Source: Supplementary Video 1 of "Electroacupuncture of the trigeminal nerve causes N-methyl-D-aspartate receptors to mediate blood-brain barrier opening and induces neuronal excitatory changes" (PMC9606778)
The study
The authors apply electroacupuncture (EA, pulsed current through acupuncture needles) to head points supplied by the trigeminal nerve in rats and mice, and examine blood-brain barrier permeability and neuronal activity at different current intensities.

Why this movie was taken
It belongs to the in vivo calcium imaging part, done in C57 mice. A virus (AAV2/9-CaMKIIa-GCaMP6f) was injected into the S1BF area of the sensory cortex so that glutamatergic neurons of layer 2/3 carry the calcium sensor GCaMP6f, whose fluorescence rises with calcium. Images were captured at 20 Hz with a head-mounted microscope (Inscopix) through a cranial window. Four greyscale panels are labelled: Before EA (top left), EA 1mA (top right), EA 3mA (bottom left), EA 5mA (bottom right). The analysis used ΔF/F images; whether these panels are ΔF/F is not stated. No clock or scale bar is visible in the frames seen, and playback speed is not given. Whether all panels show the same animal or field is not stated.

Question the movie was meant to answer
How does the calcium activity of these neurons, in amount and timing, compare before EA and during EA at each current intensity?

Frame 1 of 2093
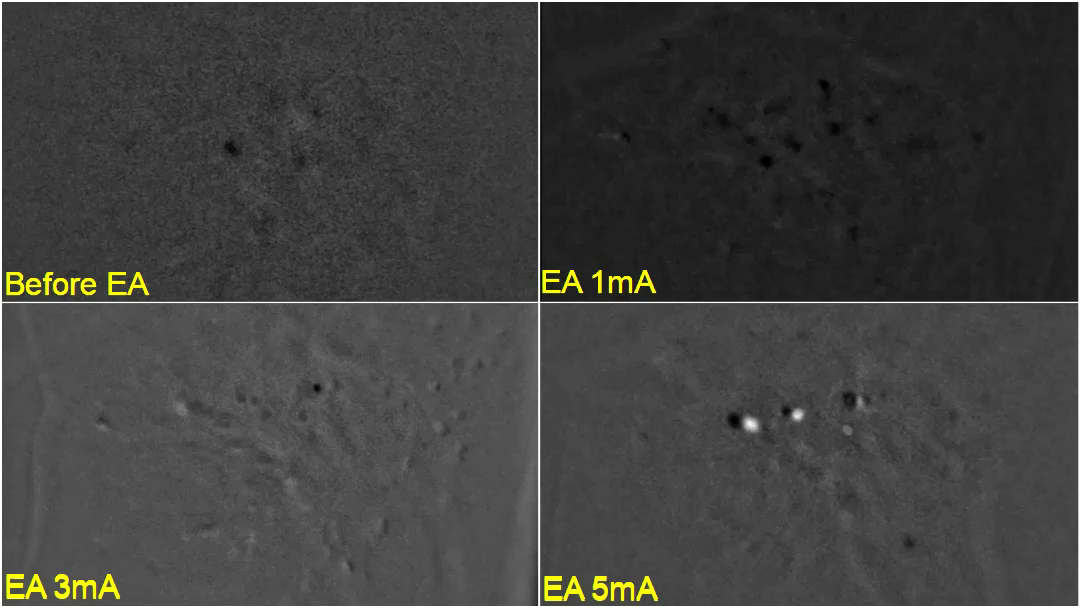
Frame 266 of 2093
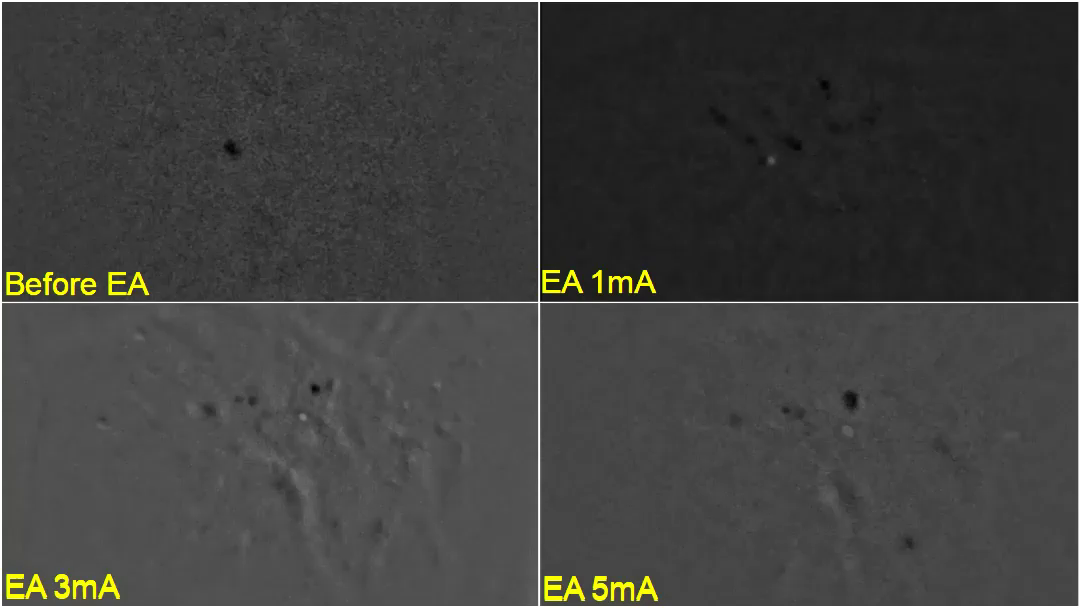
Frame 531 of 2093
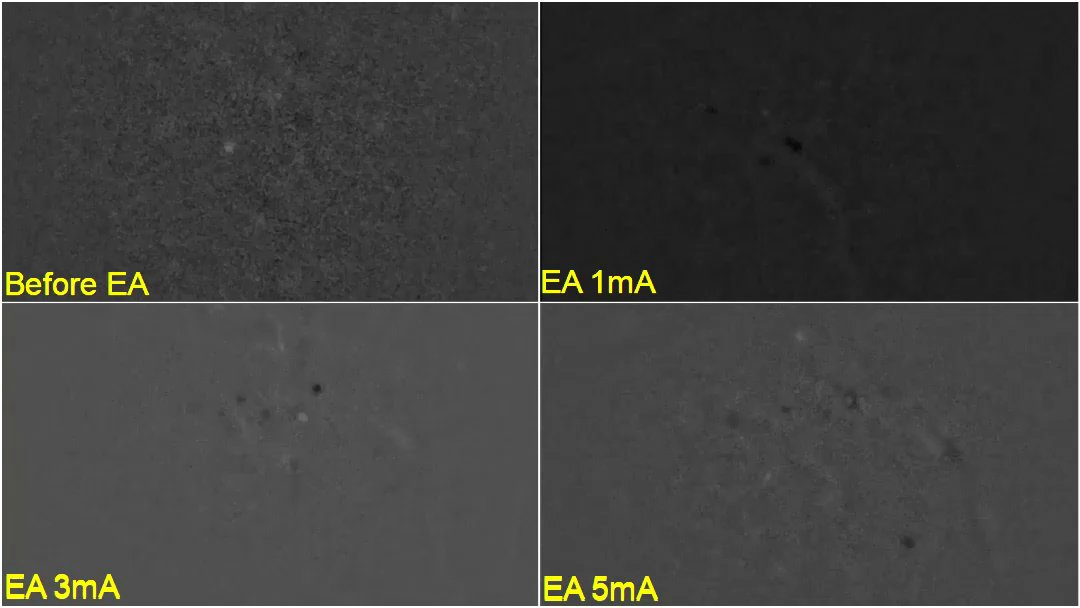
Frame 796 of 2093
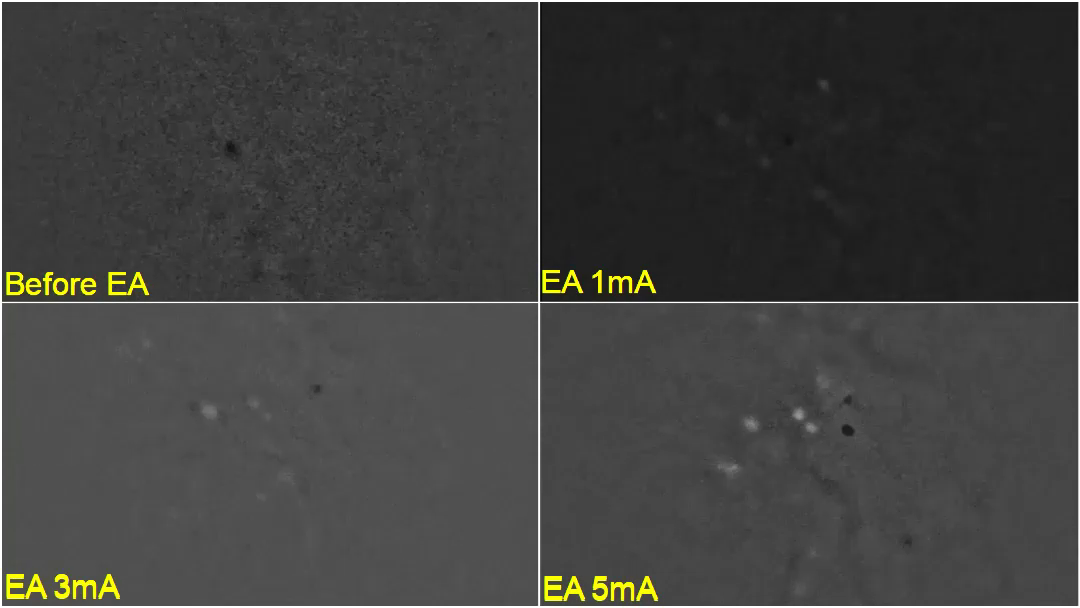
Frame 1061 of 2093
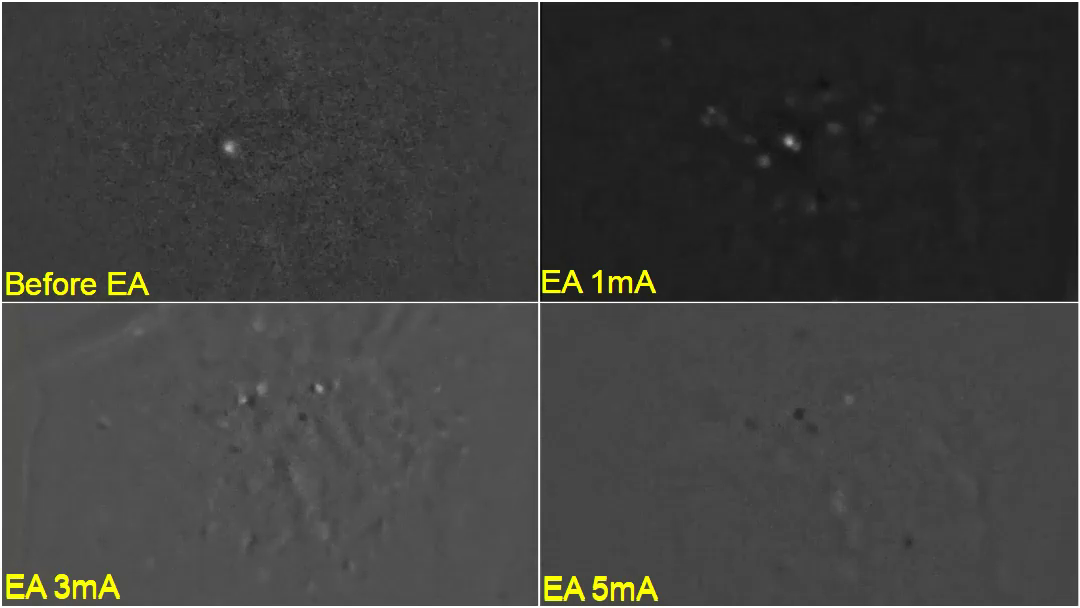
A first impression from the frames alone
The dark neurons of the opening return as the bright ensemble about 1000 frames later. The dark cells at frame 1 and the bright cells at 1016-1161 form nearly the same constellation. The central pair, its flanking cell, the left string and the right-hand cells all match. They fade to background through 299-531, pass it around 777-896 and are bright by 956-1161. The final ensemble is therefore the same set of neurons with its baseline ramping from below to above, and the 36-frame crests ride on top. If the panel is ΔF/F against a whole-clip mean, dark early and bright late is how a slow monotonic rise appears. Inference: a shared slow rise in excitability or resting calcium (wind-up over the stimulus), or a slow focus drift affecting all labelled cells.

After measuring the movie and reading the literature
Dark cells at the start brighten later
In one recording at the weakest current, 14 of 20 cell-like spots that start darker than their own average end brighter than it, through a slow rise whose cause cannot be told from this movie and which structures outside the cells change along with.

The cause of the rise cannot be settled here: there is no raw fluorescence, no sham run and no equally long unstimulated recording. The one drift test I could run went against calcium. Structure more than 20 pixels from any cell changes on nearly the same clock as the cells (correlation of successive changes 0.87).

What is seen is solid. In the first 1 mA clip, 12 of 20 early dark spots coincide with late bright spots, where shifted constellations give about 0.6 and at most five. By trace, 14 of 20 end bright, four end near background and two end dark. Many climb almost monotonically.

Part of the look is arithmetic. Every measured cell averages to about background over the clip, as in ΔF/F against the clip mean, so whatever brightens late must begin dark. Early darkness is not separate evidence of silence or inhibition. The rise itself is not made by normalisation.

The first reader's single ramp with crests on top is too simple. Half-rises range over most of the clip. The 36-frame rhythm is detectable in 13 of 25 cells and strong in five, and its strength is unrelated to ramp size. If 36.4 frames is the 12-second EA on/off cycle (inferred from the 6/6 s setting), the clip lasts about six and a half minutes.

Evidence for a slow calcium rise: the footprint is soma-sized and resembles that of true transients; 13 of the 15 most variable cells rise and none falls, against 6/6 at 3 mA and 5/5 at 5 mA; bleaching has the wrong sign. Evidence against, besides the non-soma test: drifts as large occur in opposite directions in neighbouring cells at 3 mA; a slow fall occurs before EA; the second 1 mA clip does not carry the ramp on uniformly. In equal 632-frame windows the excess over Before EA is modest, 11 up/2 down against 7 up/2 down, and that control is one clip shown three times. I favour slow optical or tissue drift for the smooth part, about 65 to 35, and genuine recruitment for the rhythmic part.

The paper reports delayed rhythmic activity at 1 mA and plots one trace that by eye matches the most rhythmic cell. It does not mention smooth ramps in what I read. Other EA and current-stimulation studies report raised cortical calcium but no such single-cell ramp in the passages read.

Verdict: a real observation in one clip, with an ordinary explanation for its dark start and an unresolved, probably optical, cause for much of its rise.

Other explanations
1. Slow focus, tissue or haemodynamic drift, about 65% for the smooth part. For: non-soma structure changes on the same clock; drifts of both signs in all other panels. Against: 13 up/0 down at 1 mA, staggering, transient-like footprint. The mean of the non-soma darkening pixels falls mainly at the start and end of the clip rather than evenly, so the match is not perfect, and light scattered from cells or spatial filtering could contribute to it.
2. Slow calcium rise, about 35%, including recovery from anaesthesia or a state change unrelated to current (no sham, so not separable).
3. One shared ramp with 36-frame crests on top in all cells (first reader's form), about 10%. For: a 76% common component. Against: half-rises from frame 125 to 1009, 2 of 20 end dark, rhythm detected in 13 of 25 and unrelated to ramp size.
4. Normalisation alone, under 3%: explains the early darkness, cannot create a rise.
5. Display rescaling, under 2%: panel median stays 32-33 until the splice.
6. Photobleaching: wrong sign.

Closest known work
Nearest: PMC9606778 (source, opened). Same: delayed calcium activity at 1 mA in this field. Left as new: the dark-to-bright identity in 14 of 20 spots and a slow ramp separate in size from the rhythm, cause unknown.
PMC10916430 (opened, passages): fibre photometry of CaMKIIα-GCaMP6s in mouse S1 during EA at CV23; signal rises during EA. Differs: bulk signal, no single-cell ramp in the passages read.
PMC6727068 (opened, passages): two-photon imaging during 5-min transcranial pulsed current; low current gives neuropil elevation and astrocyte surges, high current drives neurons. Differs: cranial current, OGB-1.
PMC10017477 (opened, passages): calcium imaging in vagus nerve stimulation; no significant change in awake mice.
PMC9205633 (opened, passages): Minian miniscope pipeline; describes slow drift in estimated shifts and corrects only translation.
PMC5223459 (search result only, not opened): voltage-dye imaging of rat S1 after EA.

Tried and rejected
- My earlier statement that the ramp 'mostly does not carry the stimulus rhythm': withdrawn. A denser off-period test finds rhythm in 13 of 25 cells, though strong in only 5.
- Earlier 55/45 split between drift and calcium: moved to 65/35 after the non-soma test.
- Matching neurons across panels by translation: 5-7 of 25, barely above the next distinct shift (5-6), not used.
- Laplacian variance as a focus measure: dominated by cell contrast.
- Radial profile as a sharpening test: ramps and transients both have a negative surround, not decisive.
- Before EA as an equally long control: rejected, it is one 632-frame clip played three times (frame correlation 0.51 at lag 632, 0.48 at 1264, median lag -0.07).
- One run stopped on memory and was repeated.

